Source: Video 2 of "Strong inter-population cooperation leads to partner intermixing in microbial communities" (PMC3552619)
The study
The authors use simulations and engineered communities of two microbial populations, growing from cells scattered on a surface, to ask how the ecological interaction between the populations affects their spatial arrangement. Interactions compared include competition, commensalism and cooperation.

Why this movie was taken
It is the equal-fitness competition case. Two non-mating Saccharomyces cerevisiae strains (S288C background), matched in fitness and needing no supplements, share nutrients and space. Green is the strain expressing YFP; red is the strain expressing DsRed. Cells were placed at random on top of agarose minimal medium, 500 cells per square mm in total, at 1:1. Time-lapse fluorescence view from above, 10x objective, 30°C; single panel. Each colour channel is normalised to the same maximum at every time point, so brightness cannot be compared between times. Blank frames are times when the dish was removed to sample replicate communities. Frame interval and total duration are not stated. Scale bar (yellow) 100 µm.

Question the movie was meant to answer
How are the two populations arranged, seen from above, as the community grows, and does that arrangement change over time?

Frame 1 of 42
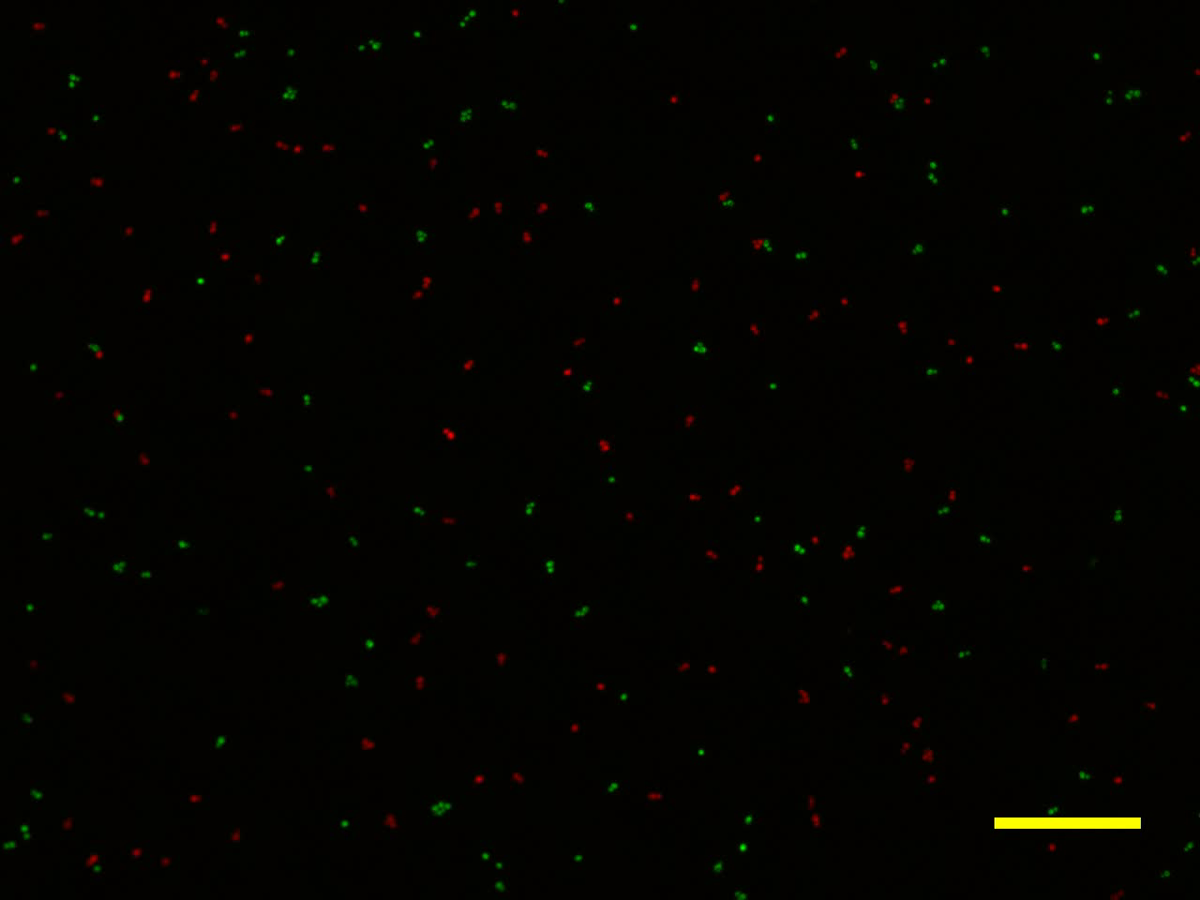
The system is two strains of budding yeast, one expressing YFP and one DsRed, sharing a nutrient surface as equals. Each cell takes up sugar and other nutrients diffusing through the agarose beneath it and multiplies by budding. Yeast cannot swim or crawl, so daughters stay beside their mothers and move mainly when growing neighbours push them. Because the strains do not mate and each passes on its own fluorescent protein, the marker reports ancestry: a patch of one marker is one or more families of that strain. Neither strain feeds or outgrows the other, so the experiment asks what arrangement comes from local birth, crowding and shared nutrients alone.

At present the community is sparse and just starting to grow. Founders of both strains are scattered in similar numbers without obvious sorting, mostly tens of micrometres apart, so most have open space around them. Many are already pairs of a larger and a smaller cell, probably mothers with buds, and some are clusters of three or four, consistent with one or two divisions, though cells deposited together would look alike. A few YFP and DsRed groups already touch, and those should be the first to compete for space. A few cells are dim, perhaps weak expressers or dying.

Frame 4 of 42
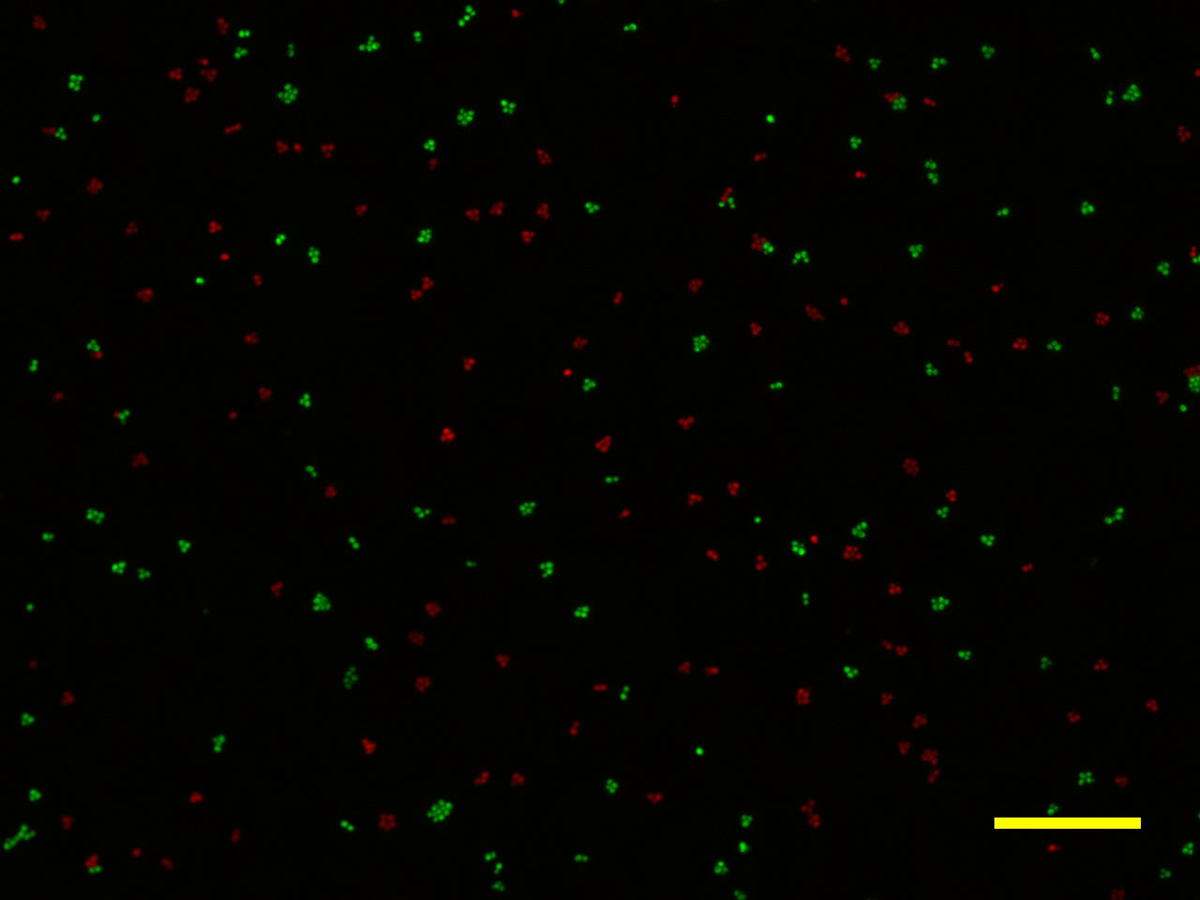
Both strains are now multiplying on the surface, and each founder is turning into a small clonal family. Most families have gained cells, by roughly one round of budding: many pairs have become tight groups of three to five, and the largest YFP group now has about ten. They stay where their founders landed, so growth, not migration, is building the pattern. Where the strains touch, the YFP and DsRed cells have mostly added daughters on their own sides and remain adjacent with little mixing.

Growth is uneven within each strain. Some singles have only just produced a bud, and a few of both strains still show none. Since the strains are matched and space is open, this probably reflects differences in lag, cell-cycle stage or viability. Early starters should claim more ground before neighbours meet. Several undivided DsRed cells outshine the growing DsRed groups, but they were already among the brightest at the start, and the brightest DsRed founder has divided and stayed bright. So they probably began with more reporter; dilution by budding in the growing groups may add to the contrast.

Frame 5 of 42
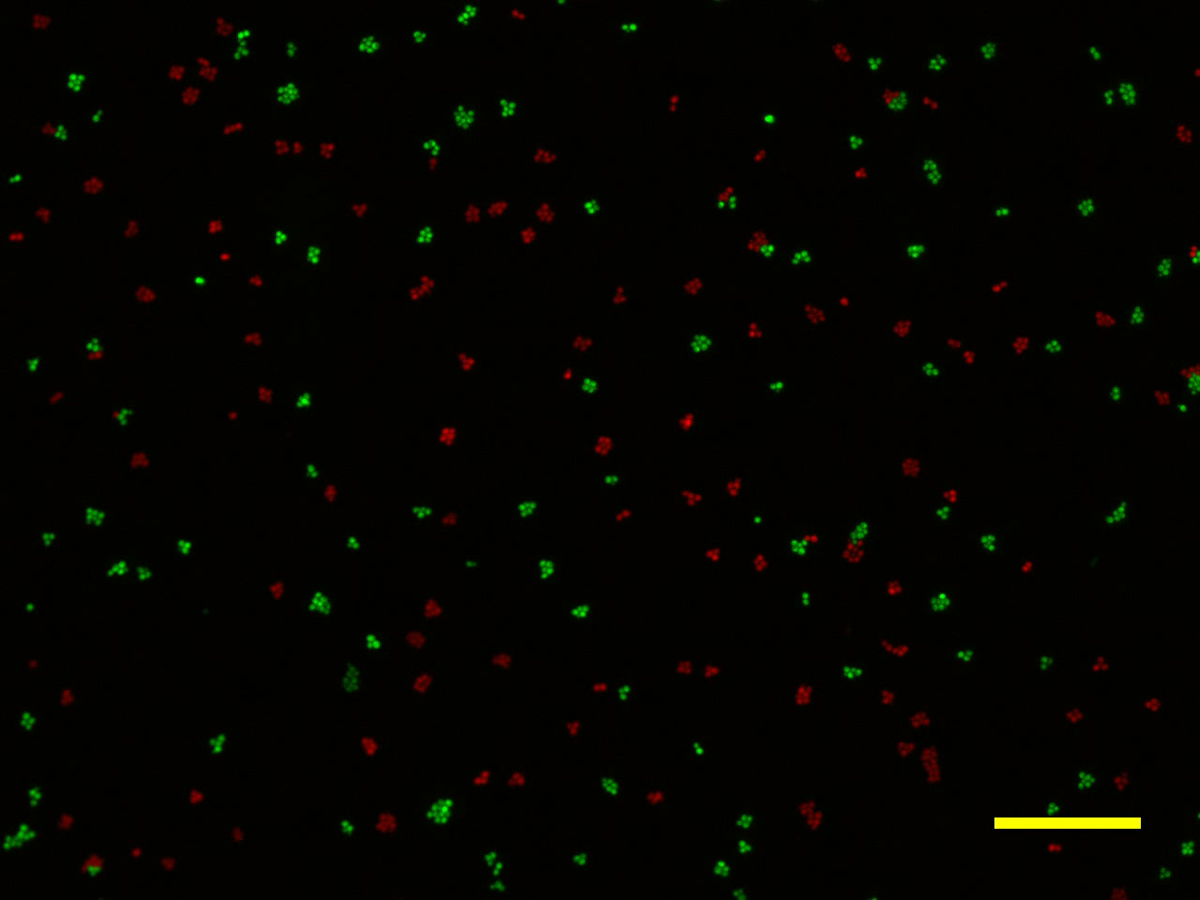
Both strains keep budding, and families are now large enough for close neighbours to meet. Many families have gained one to a few cells: DsRed groups of four or five now hold about six or more, and larger YFP groups have reached about eight to eleven. Added cells mostly fill out compact, flat rosettes, probably because new buds and pushing between siblings use the open agarose around each family.

New contacts between strains arise by this expansion. A YFP family and a DsRed family that were just separated now abut, and a nearby lone DsRed cell has become a pair reaching an adjacent YFP group. At most such contacts the families lie side by side; at one, the tip of a DsRed family already sits between two YFP groups. Partners on both sides still grow, so touching has not visibly stopped either.

Some slow cells are simply late: another lone DsRed cell has now budded. A few singles of both strains remain undivided, leaving longer lag or poor viability possible.

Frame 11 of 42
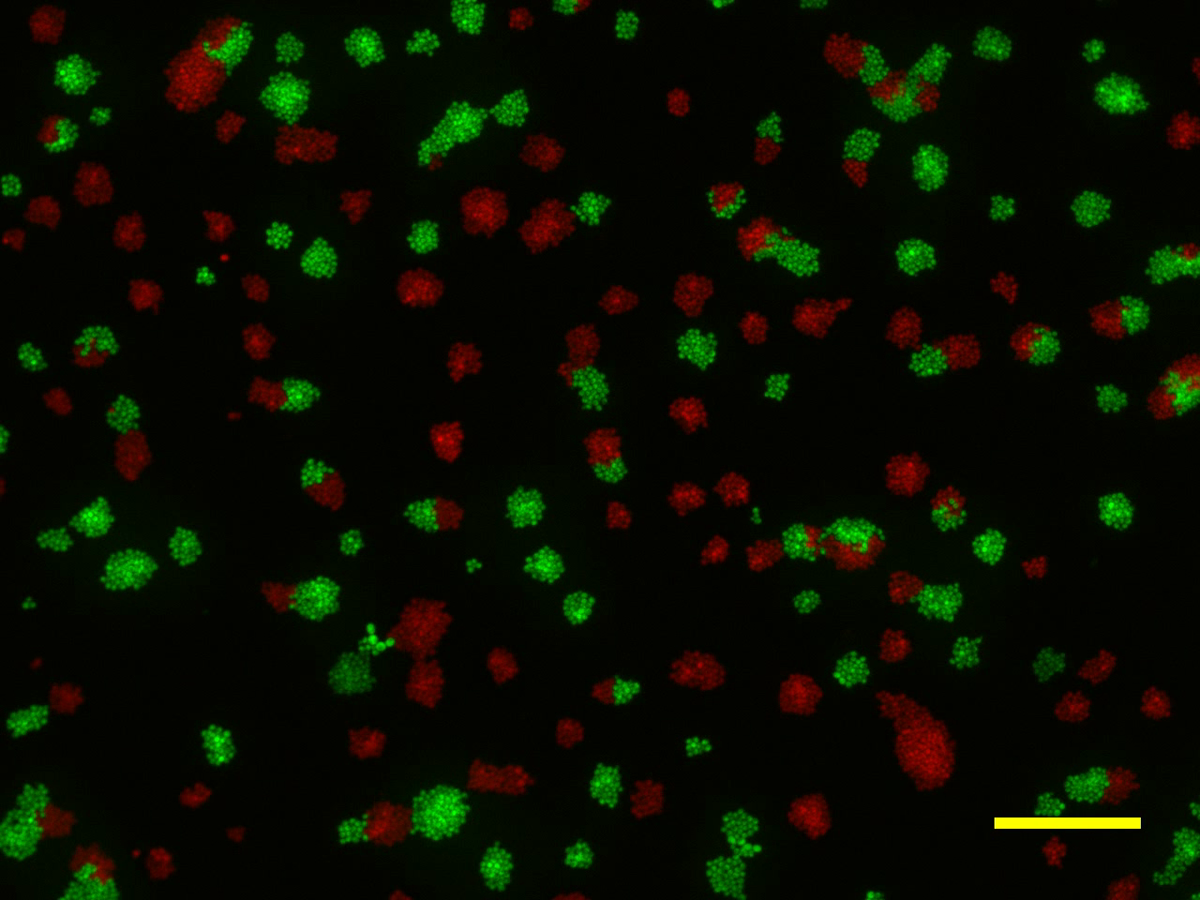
Both strains are still proliferating quickly, and the surface is becoming a mosaic of clonal patches. Many families of about five cells now hold roughly 30, around two and a half doublings, and they remain centred near their founders. Siblings pushing outward carry neighbours into contact, and ancestry decides what follows: same-strain families fuse into larger single-marker patches, while YFP and DsRed families press together as two-sector discs. In one case two DsRed families fused, then met a YFP family. Borders hold but are ragged, with a few cells interleaved where several families meet.

The largest patches now shine most at their centres, probably because crowded cells are being squeezed into a second layer. Open agarose remains, and neither strain is visibly winning.

Several late singles have caught up into small families, but at least one DsRed cell remains undivided. Two dim YFP families stayed dim while growing to ordinary size, suggesting inherited weak expression.

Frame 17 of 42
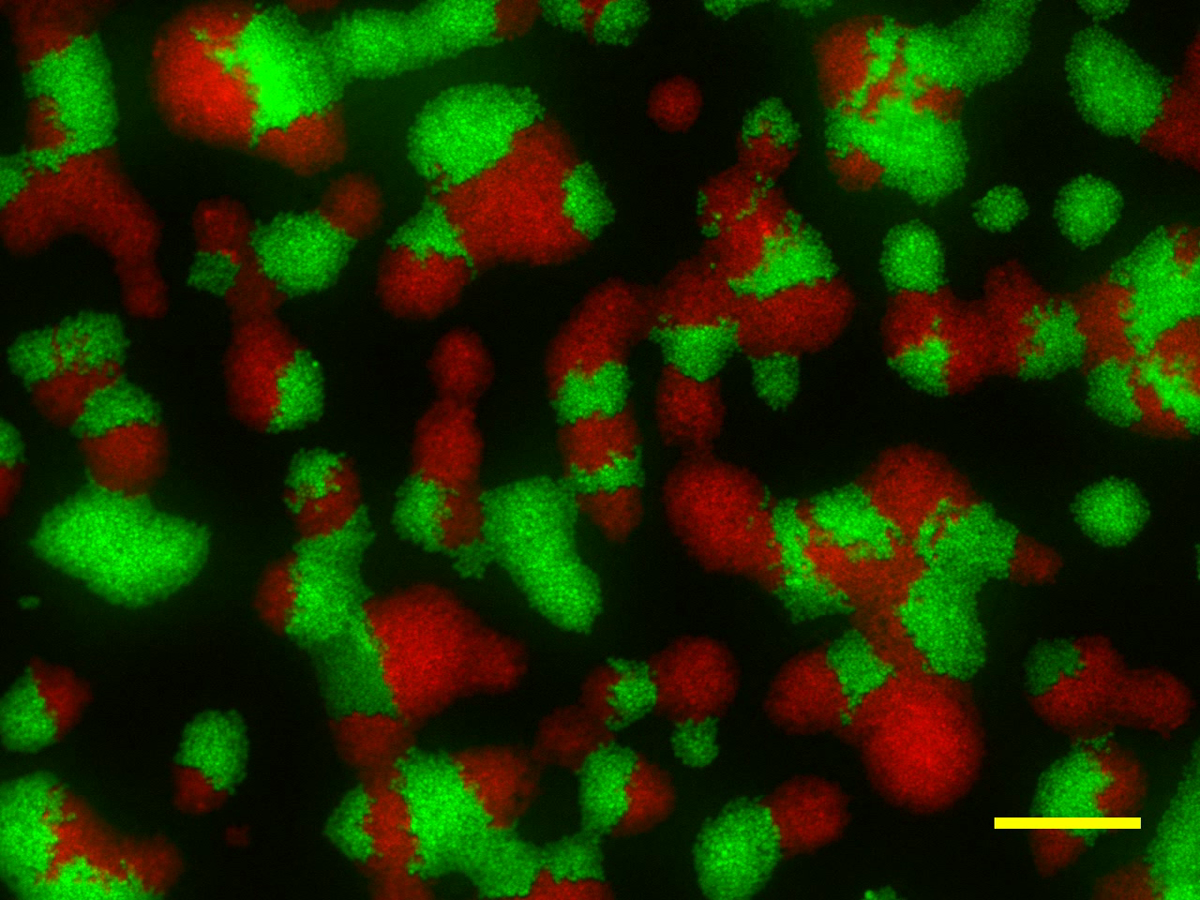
Both strains have grown from separate discs into connected chains and clumps of alternating YFP and DsRed patches, so competition for space now dominates. Each family enlarges where it was founded. Isolated YFP families have widened from about 25 to 43 µm, close to tripling their area, while crowded families expand only on their open sides. One small YFP family has become a band pinned between two DsRed patches, and such borders have barely moved since contact, as expected if evenly matched strains push equally.

Same-strain neighbours fuse and fill the notches between them. Four YFP families have become one smooth mound, perhaps shaped by surface tension in the thin water film as well as by growth. Individual cells blur in the larger patches, consistent with stacking into layers. Some YFP cells remain scattered within DsRed ground, chiefly where families met early.

The dim YFP family stays dim beside bright kin, supporting inherited weak expression. A few tiny families have hardly grown, through slow growth or local nutrient depletion.

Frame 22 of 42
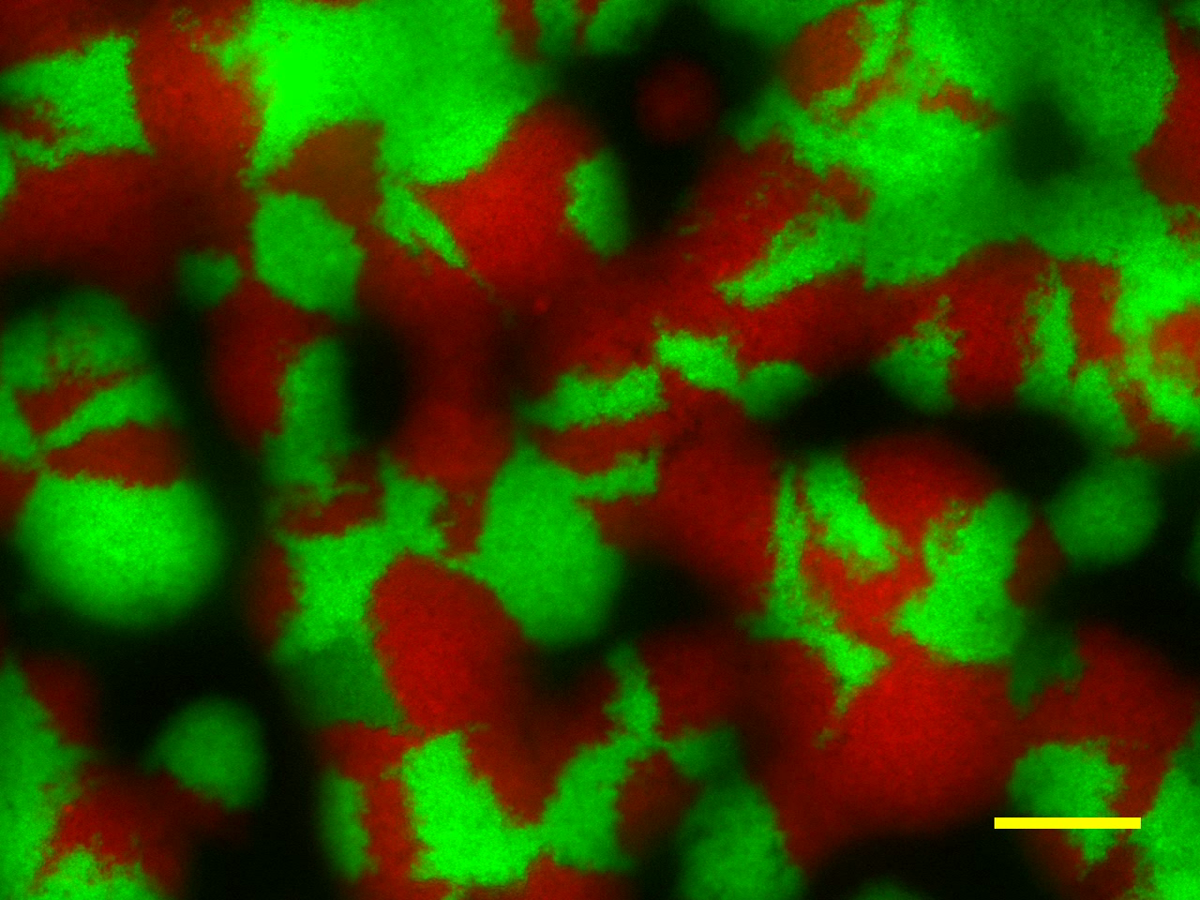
The two strains have closed most of the open agarose and fused into one near-continuous mosaic, leaving roughly an eighth of the surface bare. Bridges between neighbouring families form first; afterwards the sheet mainly widens and loses single-cell detail, consistent with growth shifting upward into thicker layers. Same-strain fusion has joined separate DsRed families into a tract across the middle, while two lone YFP families have merged into the large YFP region beside them. Both strains still hold many patches, with no clear winner.

Most borders persist, but some YFP patches between DsRed masses have been drawn into narrow wedges and streaks. Uneven local pushing, perhaps with capillary pull as mounds merge, would explain this without a fitness difference. An elongated YFP clump has also rounded up.

Space still sets how far a family spreads. A lone DsRed family in a gap widened from about 30 to 47 µm, much like an isolated YFP family, whereas a small hemmed-in YFP family widened only from about 31 to 40 µm, probably limited by crowding.

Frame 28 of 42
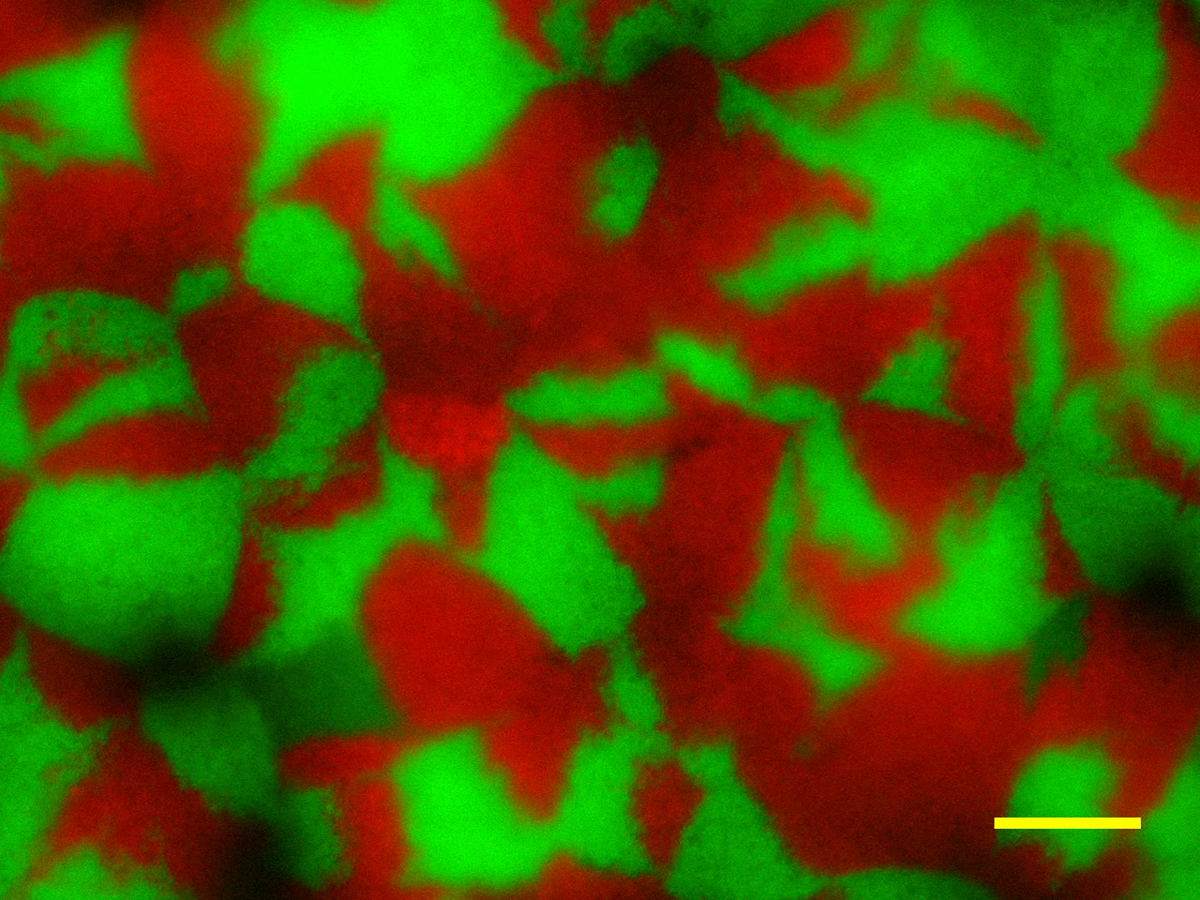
The two strains have now run out of lateral space. The families facing the last bare agarose spread until they met, leaving only small dark hollows, under 1% of the surface. Closure was quick at first; the layout then hardly changed, as expected once neighbours block each other's sideways growth and expansion is mostly upward.

The late-closing families show how contact shapes territory. Lone, rounded YFP families flattened against their neighbours into wedges and polygons, and the new seams are straighter than the ragged early borders, probably because broad fronts met instead of scattered cells. The lone DsRed family and the DsRed tract spread toward each other and joined about midway through the interval, enclosing a YFP patch as an island, which then narrowed. The small hemmed-in YFP family remains small, which fits crowding.

Older patch interiors look soft while new seams are sharp, consistent with mounds rising out of focus above thinner valleys. Both strains keep large single-marker patches, with no visible winner.

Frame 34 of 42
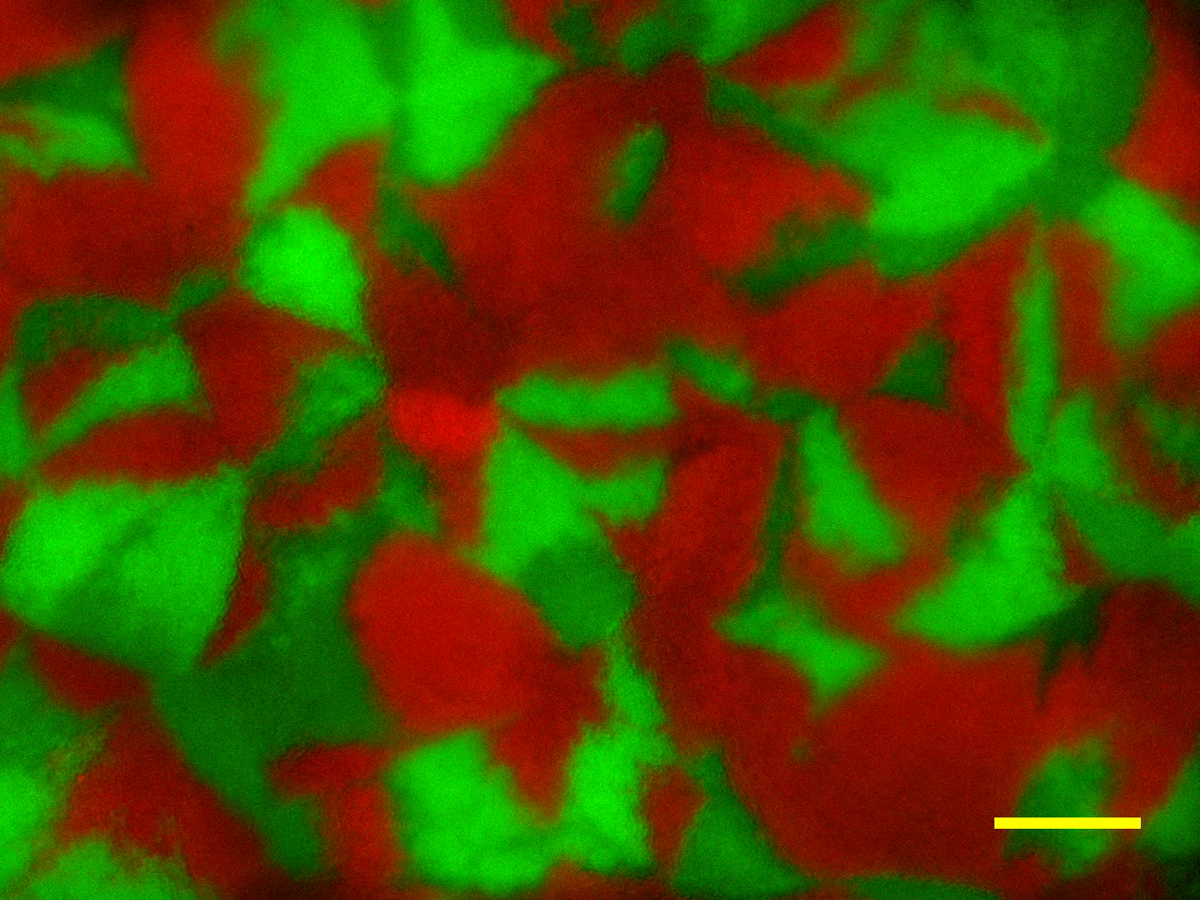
The two strains filled the last dark hollows early in this interval and then kept almost the same layout. Most YFP–DsRed borders are where they were, as expected once evenly matched families block each other sideways and growth is mainly vertical.

The YFP strain, however, has become uneven. Faint internal lines appear, then sharpen in a step that probably includes refocusing: one crosses a large YFP patch diagonally, and another divides a patch into bright and dim parts. Such seams suggest that fused same-strain families remain separate clones. The dim domains could be families with weaker YFP, or thinner or less active layers. Inherited weak expression alone does not explain a once-bright region that has dimmed beside kin that stayed bright, so late differences in growth, nutrients or expression are likely.

Small YFP wedges and the island within DsRed also dimmed, and the island narrowed, perhaps as thicker DsRed mounds lean over them. Neither strain is clearly winning.

